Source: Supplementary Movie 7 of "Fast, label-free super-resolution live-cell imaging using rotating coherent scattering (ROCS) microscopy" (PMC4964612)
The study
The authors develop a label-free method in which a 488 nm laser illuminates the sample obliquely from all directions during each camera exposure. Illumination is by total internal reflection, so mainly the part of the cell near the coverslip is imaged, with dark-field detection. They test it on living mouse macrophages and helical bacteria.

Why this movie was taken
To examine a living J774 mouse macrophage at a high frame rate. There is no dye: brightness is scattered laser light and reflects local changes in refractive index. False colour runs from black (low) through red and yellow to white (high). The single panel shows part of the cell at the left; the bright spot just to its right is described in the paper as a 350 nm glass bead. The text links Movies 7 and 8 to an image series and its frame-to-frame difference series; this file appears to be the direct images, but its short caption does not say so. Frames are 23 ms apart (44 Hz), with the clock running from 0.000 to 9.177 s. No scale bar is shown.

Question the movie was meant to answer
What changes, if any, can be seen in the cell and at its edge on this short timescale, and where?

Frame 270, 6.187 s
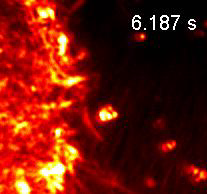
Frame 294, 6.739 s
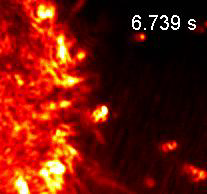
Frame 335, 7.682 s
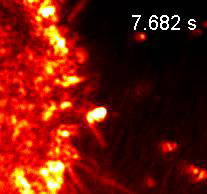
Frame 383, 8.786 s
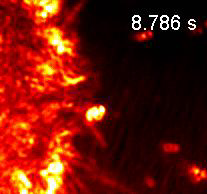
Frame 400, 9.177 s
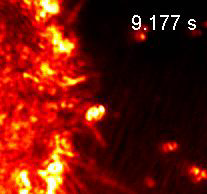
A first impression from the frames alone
The bead's jitter stops within one 23 ms frame, after many failed encounters. Seen: the bead wanders and repeatedly approaches and leaves the margin for 6.7 s. Between 6.762 and 6.785 s (frames 295-296) it steps toward the cell, becomes compact and bright, and holds its place to the end. The notes put the drop in step size at about tenfold. Known: macrophages can bind particles through receptors or nonspecifically, and beads also stick to glass. Inference: many touches without capture and then one irreversible arrest would fit a low-probability binding step. No cup or pulling is visible, and another particle stuck to bare glass in this movie, so capture is unproven.

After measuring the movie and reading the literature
A hovering bead suddenly locks beside a macrophage
In one recording, one bead that had jittered for almost seven seconds within a small area beside a living macrophage stopped within one 23 ms frame next to a thin cell protrusion; what holds it, cell or glass, was not tested.

What stopped the bead was not tested: there is no cell-free control, membrane label or pulling experiment, and this is one event in one movie.

The stop itself is real. A bright bead beside a thin protrusion of a J774 macrophage moves 2.3-3.1 px rms per frame until frame 295, then 0.23-0.27 px to the end, like a static glass spot (0.28-0.29 px). No duplicated frame explains it. The spot does not become compact; it takes a larger, fixed, elongated shape.

The account of a freely wandering bead with many failed encounters is not supported. Its mean square displacement levels off after about half a second. It stays within 16 x 13 px, and 0 of 20,000 simulated free walks stayed so confined. It is visible in all 295 earlier frames despite a nominal illumination depth of 70 nm. Only 7 of those frames come as near to the thin process as the arrest site, one of them after the process is clear. Confinement is therefore shown; a loose bond is inferred, and a pocket between margin and glass could do the same.

After arrest the bead appears to shift 2.6 px toward the cell, 15 degrees from the process axis, while glass spot B moves 0.03 px. This favours attachment to the cell but is weak. Such alignment has about an 8% chance of arising randomly, the highest threshold gives a different shift, and the other three reference spots also appear to shift. Nearby cell structures and the process itself do not share the motion. Another particle sticks to bare glass in this movie and one in Movie 3, so glass adhesion is a serious rival.

The paper calls it a diffusing bead and shows only the first 0.115 s in Fig. 4. Its supplement reports bead binding and transport along filopodia in other movies, not this event. The nearest paper I opened used the same technique and saw 100 nm beads bind J774 cells more tightly over minutes. What is left as new is the timing of one arrest, within a single frame, from a confined state.

None of the five other movies opened (0 of 5) was shown to repeat the switch, but they were seen mostly as sparse frames and the automatic count failed. I put a loose hold followed by tighter cell contact at about 45%, and glass sticking at 30%. Many beads, cell-free glass and unsaturated images would decide.

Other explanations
1. Sticking to glass, cell proximity incidental: about 30%. For: 1 other particle settles on bare glass in this movie (frames ~155-170) and 1 in Movie 3; jitter equals static spot B. Against: apparent drift of 2.6 px toward the cell while B is still, a weak point as above.
2. First capture by the cell of an unbound bead (the first reader's reading): about 17%. For: confinement could be geometric, from the concave margin and glass. Against: confinement rules out free wandering, and only 7 of 295 earlier frames reach the arrest distance, one of them after the process is clear.
3. Wedging under the process or margin, or joint glass and cell contact: about 7%. Cannot be separated here.
4. Tracking or display artefact: about 1% for the arrest; higher for the drift.

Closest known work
Nearest opened: PMC8975811. Same ROCS method, J774 macrophages, 100 nm glass beads; ~260 particles; an example sigma falls 18, 11, 7 nm over 1-5 min and mean binding stiffness rises about fivefold in 10 min. Same: thermal jitter as a measure of binding, and tightening. Different: gradual over minutes with many particles; here one bead and a single-frame drop from a much looser state.
PMC4964612 (source, opened): beads bind and move inward along filopodia.
PMC3791455 (opened): macrophage filopodia hold surface-bound bacteria; it cites filopodia pulling targets in. No jitter switch in the passages read.
PMC1913848 (Kress et al. 2007, filopodia as phagocytic tentacles): not available, known only from a reference list.
PMC5364544 (search result only, not opened): detecting binding from mobility changes.
Left as new: only the single-frame timing of one arrest from a confined state.

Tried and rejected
Template matching to Movies 3 and 8 for pixel size and earlier history: no discriminating match. Coupling of bead and process before arrest: weak or inconsistent and confounded by overlapping bead light. Shared drift with nearby cell structures: not found. Arrest count in Movie 3: failed. A delay of about 1 s before the drift: rejected, because the along-axis displacement already grows in frames 310-335 (0.24-0.54 px). Spots A, C and D are poor references (clock digits near A; flicker or slipping in C and D).

